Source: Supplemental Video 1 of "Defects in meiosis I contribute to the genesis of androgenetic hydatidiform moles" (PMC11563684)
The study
The authors search for gene variants in women with recurrent hydatidiform moles (abnormal pregnancies), and study mice lacking one candidate gene, Hfm1, which encodes a helicase used in meiosis I. They examine how oocytes from these mice go through meiosis.

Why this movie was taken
To follow meiotic maturation live in an Hfm1-/- mouse oocyte; a companion movie shows the wild type. Oocytes came from hormone-primed young females (about 3 weeks old), were matured in culture for 18.5 h, stripped of cumulus cells and incubated with dyes for 30 min; imaging began after about 19 h of culture. Red is DNA (nuclear stain), green is α-tubulin (SiR-tubulin, which labels spindle microtubules), and grey is phase contrast. Single panel with one oocyte in the centre and parts of neighbours at the edges. Spinning-disk confocal, one frame every 10 min; the printed clock (h:min) runs from 00:00 to 04:10. Scale bar 10 µm.

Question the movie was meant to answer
How do the DNA, the spindle microtubules and the outline of an oocyte lacking HFM1 change over time, and where are the DNA and spindle located?

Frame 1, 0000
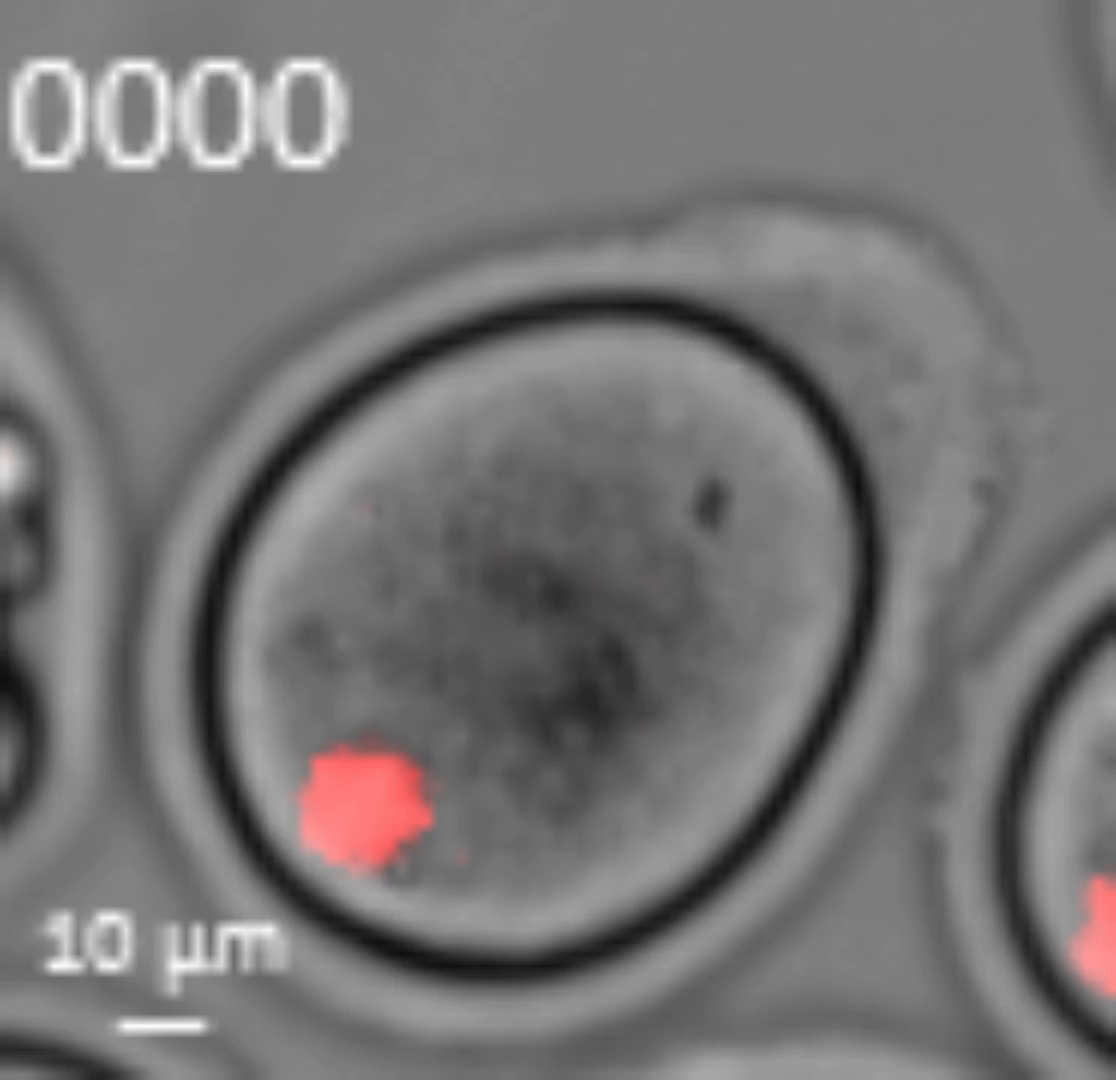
This is a mouse oocyte completing, or failing to complete, its first meiotic division inside its glycoprotein coat, the zona pellucida. Normally the nuclear envelope (germinal vesicle) breaks down, microtubules build a spindle without centrioles, and actin carries it to the cortex. There homologous chromosomes separate, and one set leaves in a small polar body while the egg keeps nearly all the cytoplasm. Crossovers hold homologues in pairs so that they can be pulled toward opposite poles. HFM1 promotes crossovers in other work, so its loss should leave many unpaired chromosomes that align poorly and may delay or distort division. The movie tests where the chromosomes and spindle go.

After about 19 h in culture, when many wild-type oocytes have extruded a polar body, this oocyte shows none in this plane. Its DNA forms one compact, ragged mass about 15 µm across, a few micrometres beneath the cortex. No germinal vesicle is evident, so the oocyte has probably resumed meiosis, and its chromosomes are already off-centre. No separated chromosome sets are resolved. α-Tubulin signal is not visible, but weak dye uptake or focus could hide a spindle, so its absence cannot be concluded.

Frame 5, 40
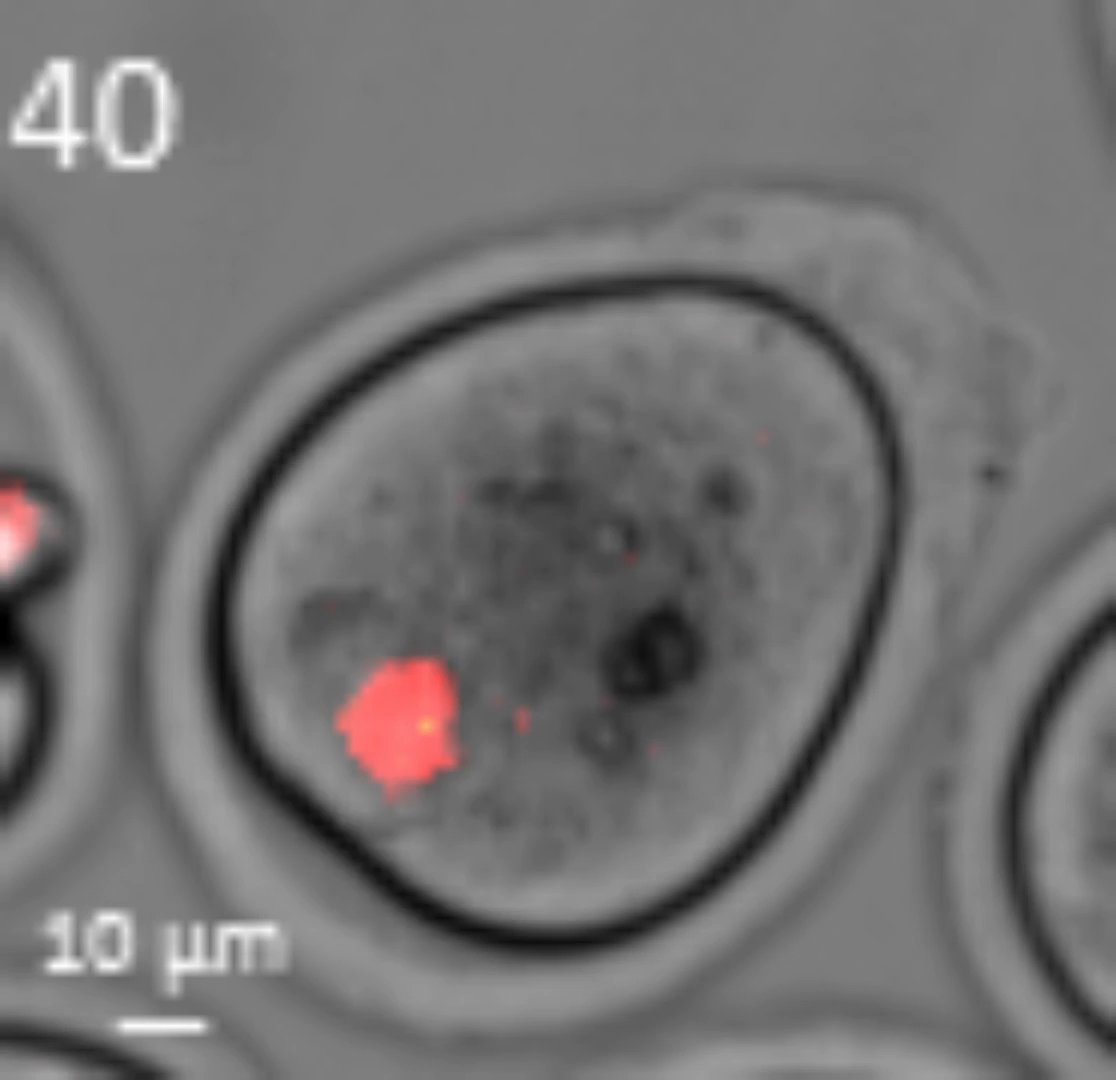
The oocyte cortex next to the chromosomes has suddenly become contractile or been remodelled, and the DNA has moved inward. For the first 30 min the chromosomes hardly shifted, as though held beneath the cortex. Then, within 10 min, the overlying cortex flattened and dented slightly, pulling away from the zona and widening the perivitelline space. The oocyte bulged on its far side, and the DNA moved about 10 µm toward the cell interior.

The DNA remains roughly as near to the dented cortex as before, so cortex and chromosomes probably moved together, pushed by actomyosin tension or the cytoplasmic flow it drives. In wild-type oocytes, chromatin near the cortex organises actin and myosin there, and cortical contraction accompanies anaphase and polar body extrusion, so this may be the start of a division attempt. Rotation of the oocyte could contribute to the shift.

The chromosomes still form one mass, with no visible separation. One tiny α-tubulin speck over the DNA does not establish a spindle.

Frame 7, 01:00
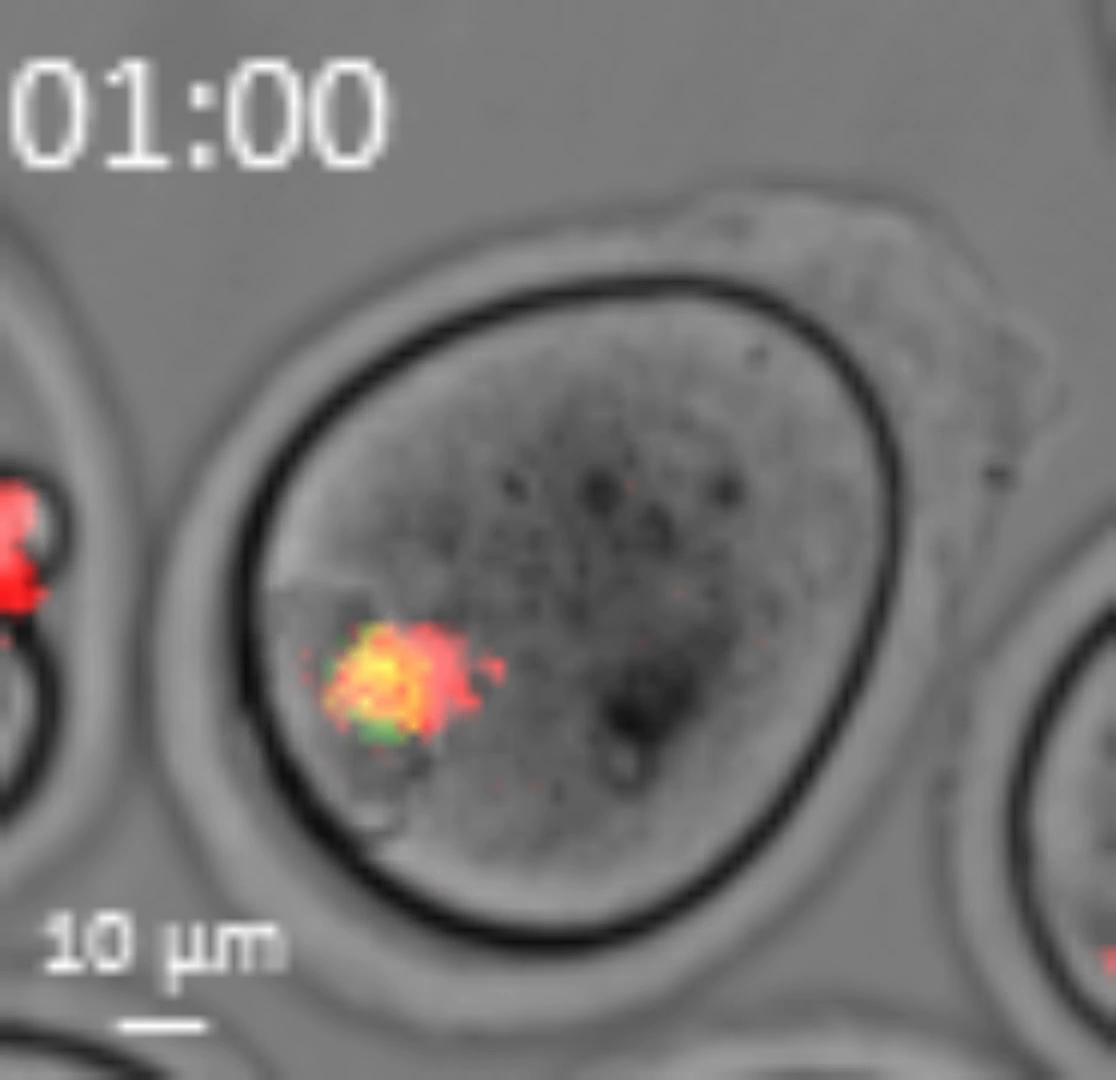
The oocyte's spindle microtubules are now becoming visible on the chromosomes, and the cortical dent has relaxed. α-Tubulin signal built up from scattered specks over the DNA at 50 min to a strong patch about 13 by 9 µm by 1 h, mostly over the cortex-facing half and slightly beyond it. Slow loading of the tubulin dye explains this best: in the wild-type companion movie, which starts after polar body extrusion, tubulin signal also climbs gradually, first in the polar body and much later in the egg. The spindle was therefore probably there already, so this is not good evidence for new assembly, although microtubule bundling or a spindle turning into focus could contribute.

The DNA has lengthened to nearly 20 µm, with a small fragment toward the cell interior. This may be early anaphase or chromosomes scattered along the spindle, as expected if crossovers are missing, but two separate sets are not resolved.

Near the DNA, the cell edge lost its sharp outline at 50 min, then re-formed as a rounder contour. Faint fold-like lines now border the cytoplasm around the chromosomes. They may be membrane furrowing out of plane, supporting an attempted division, though no polar body is evident here.

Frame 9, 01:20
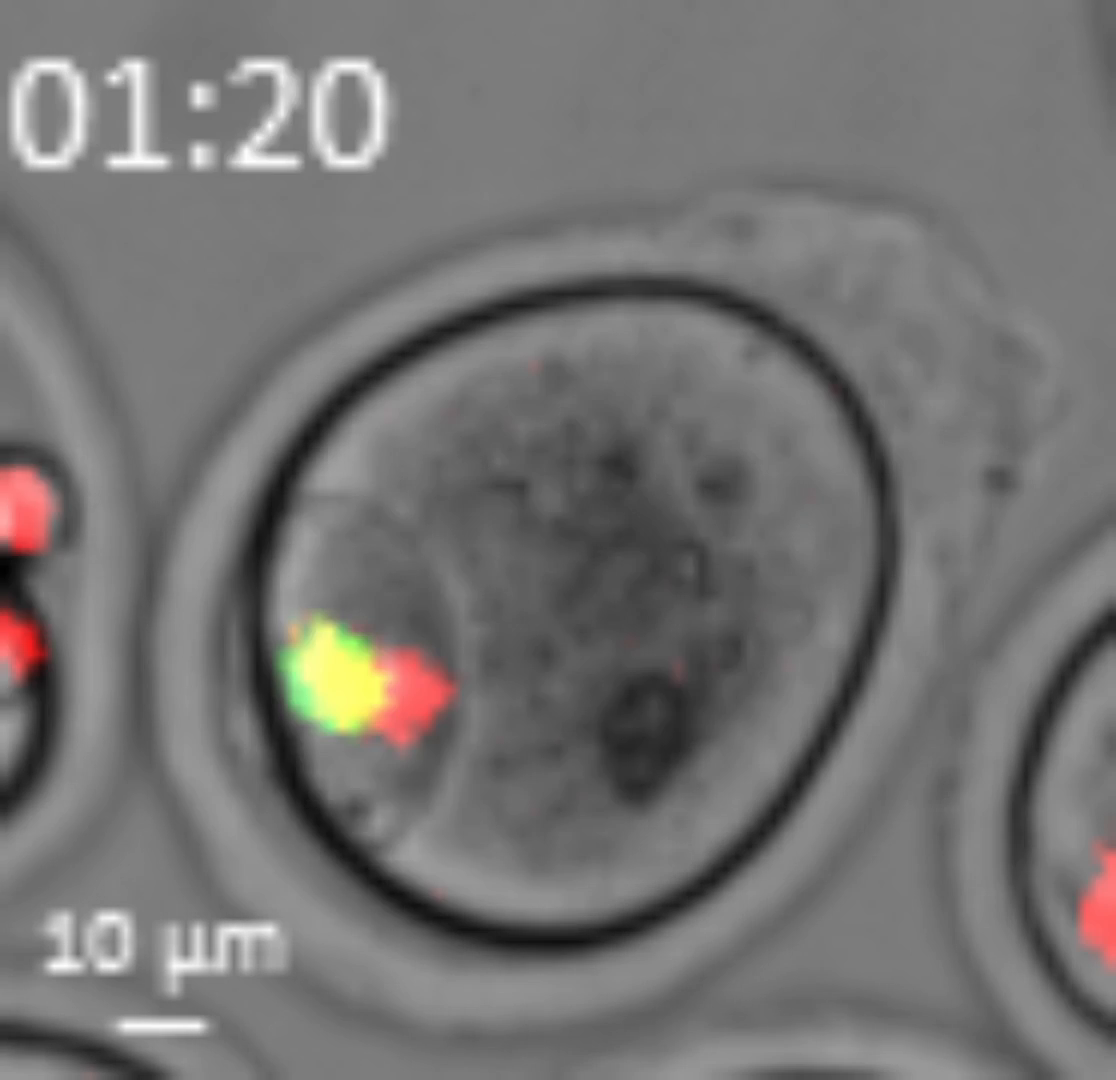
The oocyte appears to be partitioning off the region around its chromosomes, probably as an unusually large polar body seen nearly face-on. The faint folds seen at 1 h grew into a long arc on the interior side of the DNA by 1:10, and by 1:20 the arc encloses a smooth, granule-poor compartment about 40 by 20 µm. The wild-type polar body in the companion movie is about 30 by 11 µm in profile, so this compartment looks larger, although the viewing angle differs. The outer contour shows no deep cleft, but a faint second line now lies outside it in the perivitelline space. That suggests the compartment sits partly above or below the egg's midplane and bulges past its edge; complete separation is not established.

All the DNA visible here overlies this compartment, having moved about 4 µm back toward the cortex. If it truly lies inside, the egg could lose both chromosome sets. The DNA is now two touching lobes, and brighter, denser α-tubulin covers only the cortex-facing one. A normal late-anaphase spindle would have microtubules between two separated sets, so segregation looks abnormal, although projection or uneven labelling could contribute.

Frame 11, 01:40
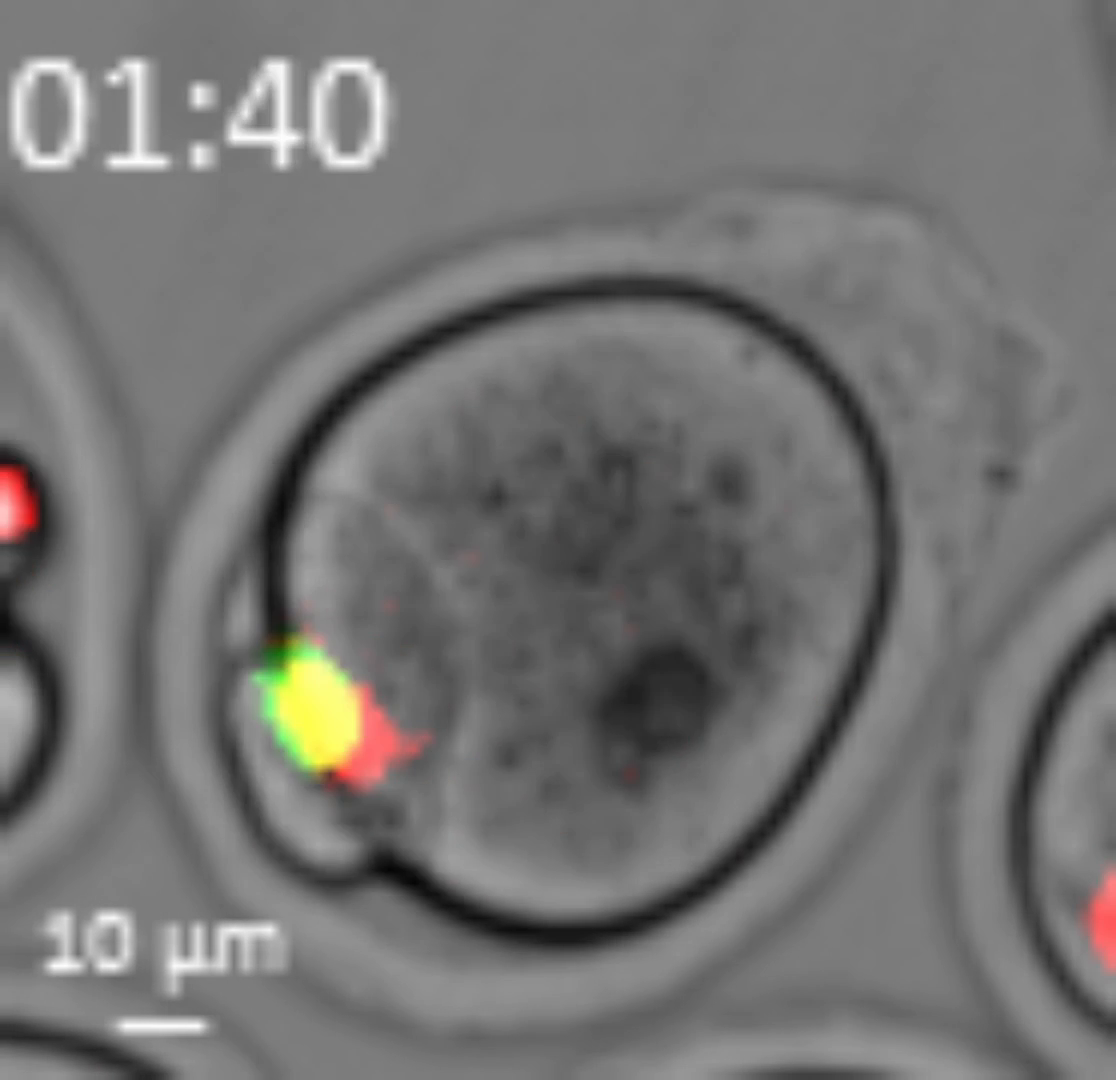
The oocyte's chromosome-bearing region now stands out as a lobe at the cell edge, which strengthens the case for an attempted, oversized polar body extrusion. Until 1:30 the egg's main contour was smooth, with only faint membrane lines outside it in the perivitelline space. By 1:40 a lobe nearly 30 µm long presses toward the zona, with a sharp cleft at one end and a notch beside the spindle at the other. Fresh outward pushing, with actomyosin cutting the cleft, could produce this within 10 min. The earlier outer lines make it at least as likely that a bulge formed out of plane is rolling into profile.

The cleft meets one end of the internal arc, so the arc is probably the compartment's far edge or its furrow membrane, seen through the egg. The notch falls short of the arc's other end, and separation remains unproven.

The DNA moved about 5 µm with the α-tubulin to the base of the lobe. Its two masses still touch, microtubules still cover only the outer one, and no comparable DNA mass is visible in the main cytoplasm. Cortical division therefore seems to be proceeding without clear chromosome segregation.

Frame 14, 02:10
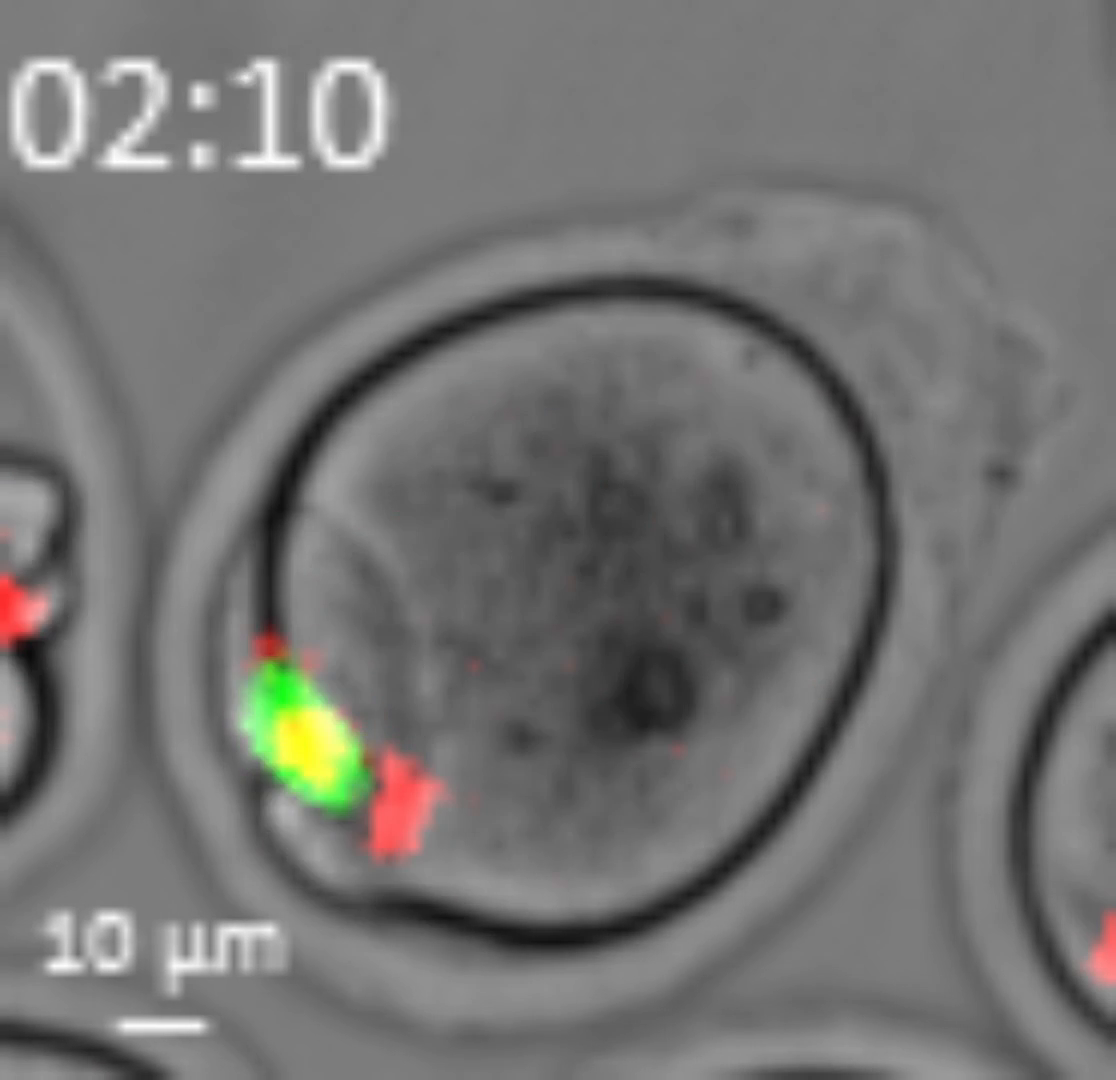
The oocyte's DNA is now parting into two masses, so my 1:40 view that the cortex was dividing without chromosome segregation needs revising. The masses touched until about 2:00. By 2:10 a narrow gap lies between them, and their centres have moved from about 8 to 12 µm apart. The inner mass has become a compact bar. Over the same half hour the spindle lengthened from about 16 to 20 µm at a constant width, as in anaphase, although a spindle tilting into the plane of view would also look longer and uncover the gap.

Microtubules remain around the outer mass alone, now as a tapered body that extends past the DNA at both ends. A normal anaphase midzone would lie between the two sets, so this could be a spindle that has lost part of its chromosomes, or one chromosome set beside a poorly labelled one. A small DNA piece at the spindle's outer end has grown more distinct and may be a misaligned chromosome, plausible if crossovers are missing.

Cytokinesis is not clearly advancing: the cleft shallowed, sharpened and shallowed again, while the internal arc drew toward the cortex, as it would if the compartment were rolling toward the edge. Which compartment holds the inner mass remains unresolved.

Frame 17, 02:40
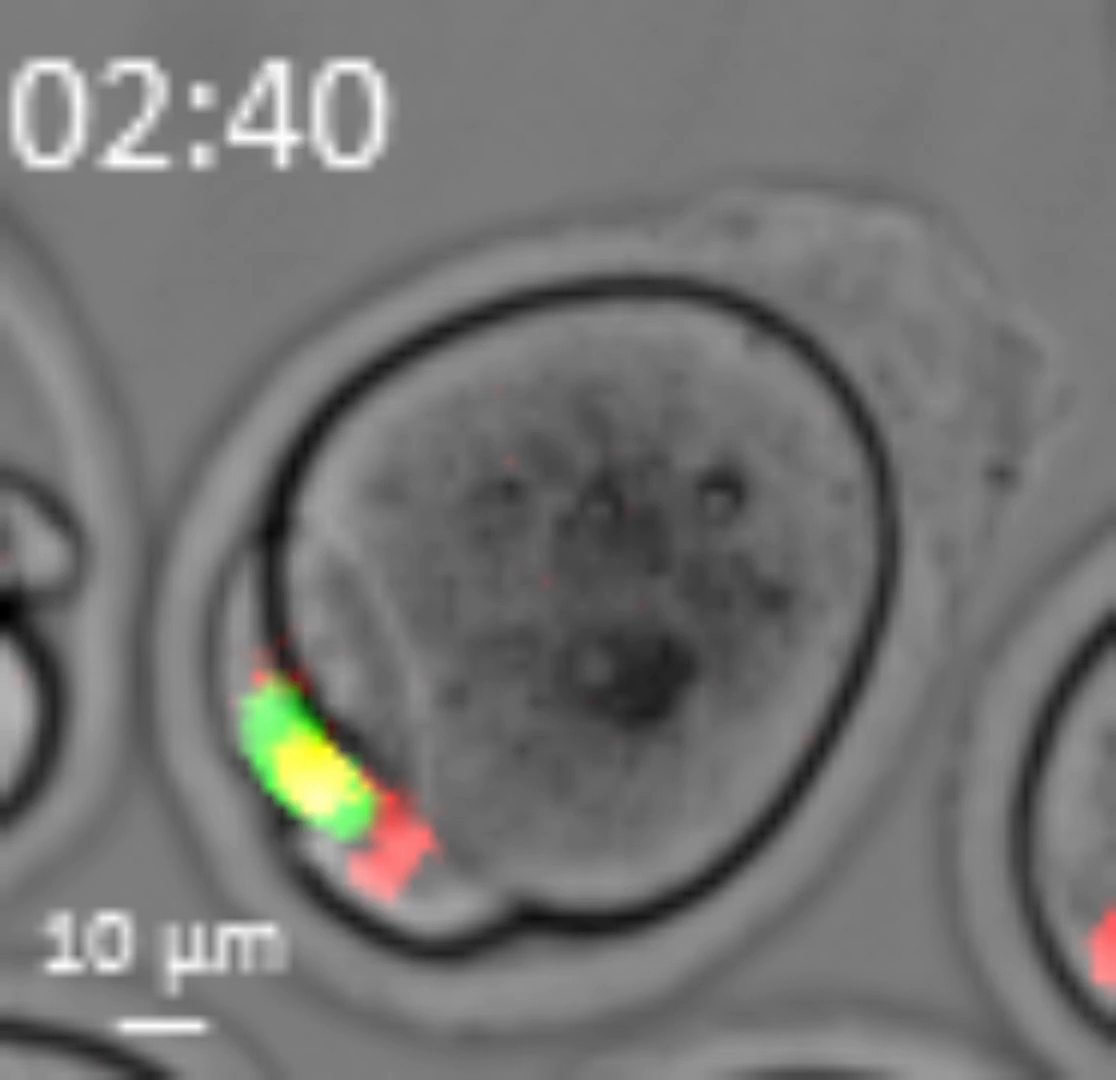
The oocyte's division boundary now appears in a new place, leaving more of the DNA on the polar-body side. The first cleft smoothed out by 2:20. A notch formed about 15 µm farther along the cortex, away from the spindle, by 2:30 and was sharper at 2:40. The lobe between spindle and notch now reaches past the inner DNA mass, which moved about 5 µm outward. A dark membrane-like border also grew along the egg-facing side of the spindle, and the internal arc kept drawing toward the cortex. All of this fits one large compartment rolling into profile, so that its true edge comes into view. Actomyosin relaxing at one site and contracting at another is also possible, but nothing here reports it.

Chromosome separation has paused. The two masses remain about 12 µm apart and the gap at 2:10 has nearly closed, while the spindle grew only from about 20 to 22 µm. Microtubules still surround the outer mass alone, with faint DNA specks at the spindle's far end. No comparable DNA is visible in the main cytoplasm, so both masses could be heading into the oversized compartment, but a closed boundary is not shown.

